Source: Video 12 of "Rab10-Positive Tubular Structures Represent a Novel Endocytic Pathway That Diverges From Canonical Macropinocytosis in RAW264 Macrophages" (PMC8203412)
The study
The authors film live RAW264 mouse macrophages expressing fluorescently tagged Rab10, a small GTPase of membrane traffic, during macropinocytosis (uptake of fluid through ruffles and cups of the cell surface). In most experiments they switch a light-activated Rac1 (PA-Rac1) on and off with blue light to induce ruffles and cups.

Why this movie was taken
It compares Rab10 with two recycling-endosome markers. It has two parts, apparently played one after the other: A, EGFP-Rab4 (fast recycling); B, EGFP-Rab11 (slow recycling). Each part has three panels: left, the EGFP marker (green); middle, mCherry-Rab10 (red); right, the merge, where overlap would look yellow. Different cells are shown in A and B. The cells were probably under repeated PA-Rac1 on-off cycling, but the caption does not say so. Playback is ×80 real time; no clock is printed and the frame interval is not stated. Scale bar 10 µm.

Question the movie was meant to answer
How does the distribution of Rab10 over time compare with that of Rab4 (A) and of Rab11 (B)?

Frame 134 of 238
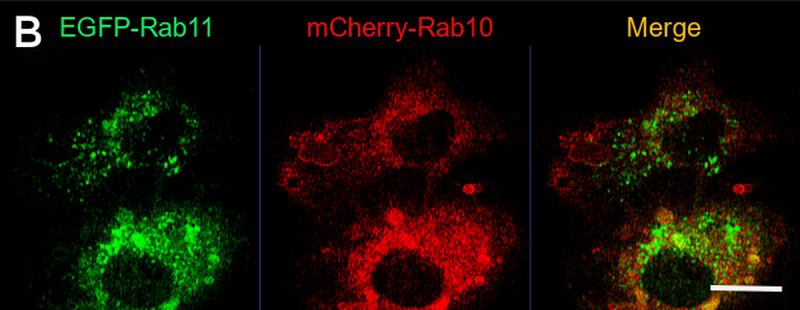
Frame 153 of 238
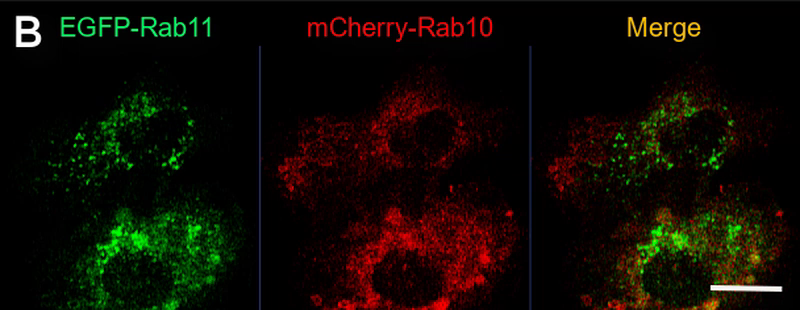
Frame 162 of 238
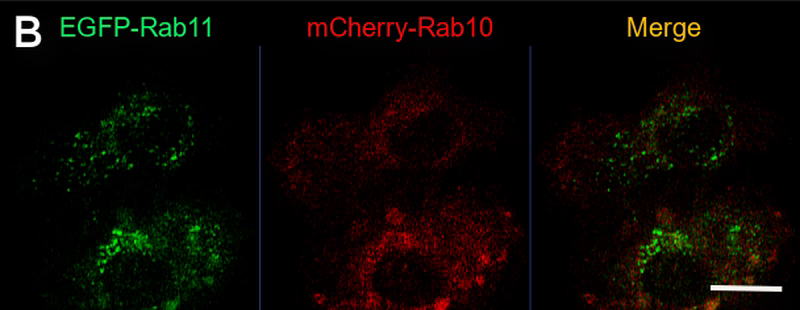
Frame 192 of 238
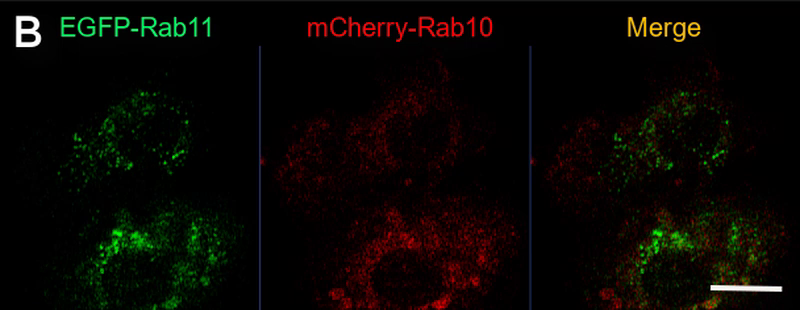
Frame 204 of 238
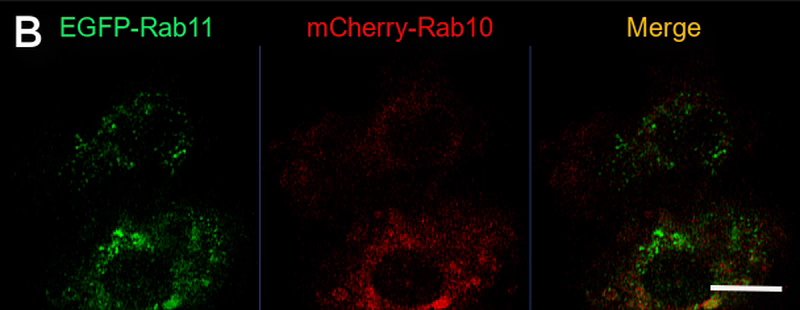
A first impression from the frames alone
Rab11 weakly joins only the two largest Rab10 compartments, first or mainly on the wall facing the cell body. Seen: at frames 129-136 a thin Rab11 arc coincides with the Rab10 outline on the side facing the Rab11 puncta. At frame 143 a faint, broken Rab11 outline follows the same compartment. At frames 217-224 the oval compartment again shows a mixed rim on its inward side. The smaller loops and the bright rosette beside them are mostly free of Rab11, although some carry brighter Rab10, so channel leakage alone is a poor explanation. Established: Rab11 marks slow-recycling membranes in other cells. Inference: Rab11 may reach a Rab10 membrane only once it is large or old enough, or only where recycling vesicles can touch it. This one-sided pattern repeats in one cell and is neither a full handover nor full separation.

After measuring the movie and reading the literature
Rab11 patch joins one Rab10 compartment late
In one macrophage, a large bubble-like compartment already coated with Rab10 later showed a faint patch of the recycling marker Rab11, but other rings show that large size or facing the cell body does not decide which ones have it.

What this movie cannot settle comes first: there is one focal plane, no single-colour control, and no second Rab11 movie among those opened. How Rab11 arrives is therefore untested.

Macropinocytic cups in these macrophages (premacropinosomes) are coated with Rab10, and the paper argues that they lie apart from the recycling system marked by Rab11. The first reader saw faint Rab11 on two and proposed that only the largest acquire it, on the wall facing the cell body.

The signal is real. I aligned the panels, traced Rab10 rims, and compared green on each rim with its flanks and with displaced copies of the contour. The large compartment carries an excess of 7-16 units at frames 123-149 and the oval one 8-14 at 215-226, against 0±4 by chance. Leakage is unlikely: a brighter isolated Rab10 ring gives a green/red ratio of at most 0.06, against 0.17-0.43 on the large compartment.

The rule fails. Of 6 rings traced, 4 carry clear Rab11, and two of these are small: one of about 2.2 µm with as much excess as the oval one early on, and one of about 1.4 µm in the lower cell with the most of all. The large compartment was already 3.0-3.7 µm wide at frames 102-116 without significant Rab11. A weak rosette ring fits the size idea, but size is not the switch. On the large compartment Rab11 sits on the bottom wall, with almost none on the nucleus-facing side; the oval one is all-round, leaning slightly inward only at the end.

What remains is timing, in 1 of 6 rings. The large compartment goes from 3 to 14 units between frames 117 and 125 (five images) at constant diameter, while Rab10 rises from 38 to 57. A test run for this report cuts both ways. Margin-wide green, including other Rab10-bright pixels, rises briefly at 117-121, just as the patch appears, which a focus change or a wave of vesicles could cause; until frame 121 the patch is no stronger than the brightest displaced contour. By 127 that rise has reversed, yet the patch stays and exceeds all 36 displaced contours. I infer local delivery or docking of Rab11 carriers, at about 55%.

The paper already says Rab11 was 'slightly observed' on premacropinosomes. Fig. 7D resembles the early, nearly Rab11-free state, and Supplementary Fig. S1 has no Rab11. Rab11 on macropinosomes is known from Shigella-infected epithelial cells. This adds a modest temporal detail from one cell.

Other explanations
1. A focus change or moving membrane brings a Rab11-bearing wall into the plane (about 20%). For: brief margin-wide green rise at 117-121, including other Rab10-bright pixels. Against: that rise reverses by 127 while L1 keeps its signal to 149; image sharpness is steady.
2. Rab11 puncta or a tubule pressed against the outside, no shared membrane (about 20%). For: dark lumen, dense puncta beside it. Against: rim exceeds both flanks and displaced contours give 0±4; thin continuous arc. At 7 px/µm docked and fused cannot be separated.
3. Red-to-green bleed-through (about 2%). Against: ratio at most 0.06 on brighter isolated rings.
4. Size threshold as the switch (about 3%). For: rosette ring weak. Against: two small positive rings and a large negative stage.
Separate claim, inward wall favoured (about 10% likely): for, slight inward lean of L2 at 222-226; against, bottom-biased L1. Bright cytoplasm outside L1's right wall could mask signal.

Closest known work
Nearest: PMC8203412 (source, opened): same cells, slight Rab11 on premacropinosomes. New here: timing, patchiness and numbers only.
PMC4868309 (opened at Rab11 passages): Rab11 recruited directly to macropinosomes at Shigella invasion sites in epithelial cells, stated there as not previously shown in other systems to their knowledge; infection-driven, no Rab10.
PMC7485983 (opened at passages): Rab8A/Rab11A recruit exocyst to those macropinosomes; no Rab10 pairing in the passages read.
PMC6438586 (opened at passages): Rab11 effector FIP2 at phagocytic cups of human macrophages; phagocytosis.
PMC9305350 (abstract only): RAB10 promotes recycling from RAB11 endosomes in hepatocytes.
PMC2726762 (abstract only): staged transient Rab21 on RAW264 macropinosomes; same kind of event, other Rab.
PMC8325962, PMC8339009, PMC4179697 (searched inside): no Rab11 passage found.

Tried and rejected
Misregistration: rejected; the first montage used a 9-px wrong offset and was not used for measurement. Bleed-through: rejected. Random puncta: displaced contours; time-shuffled contours had means of about -2 to 4 but maxima sometimes near the observed value, partly because other frames hold the same compartment. Size switch and inward-wall rule: not supported. Pure focus change: weakened, not excluded. A tiny-ring trace at frame 222 failed. The lower ring could not be measured before frame 205, where display brightness jumps about threefold, so its onset is unknown.

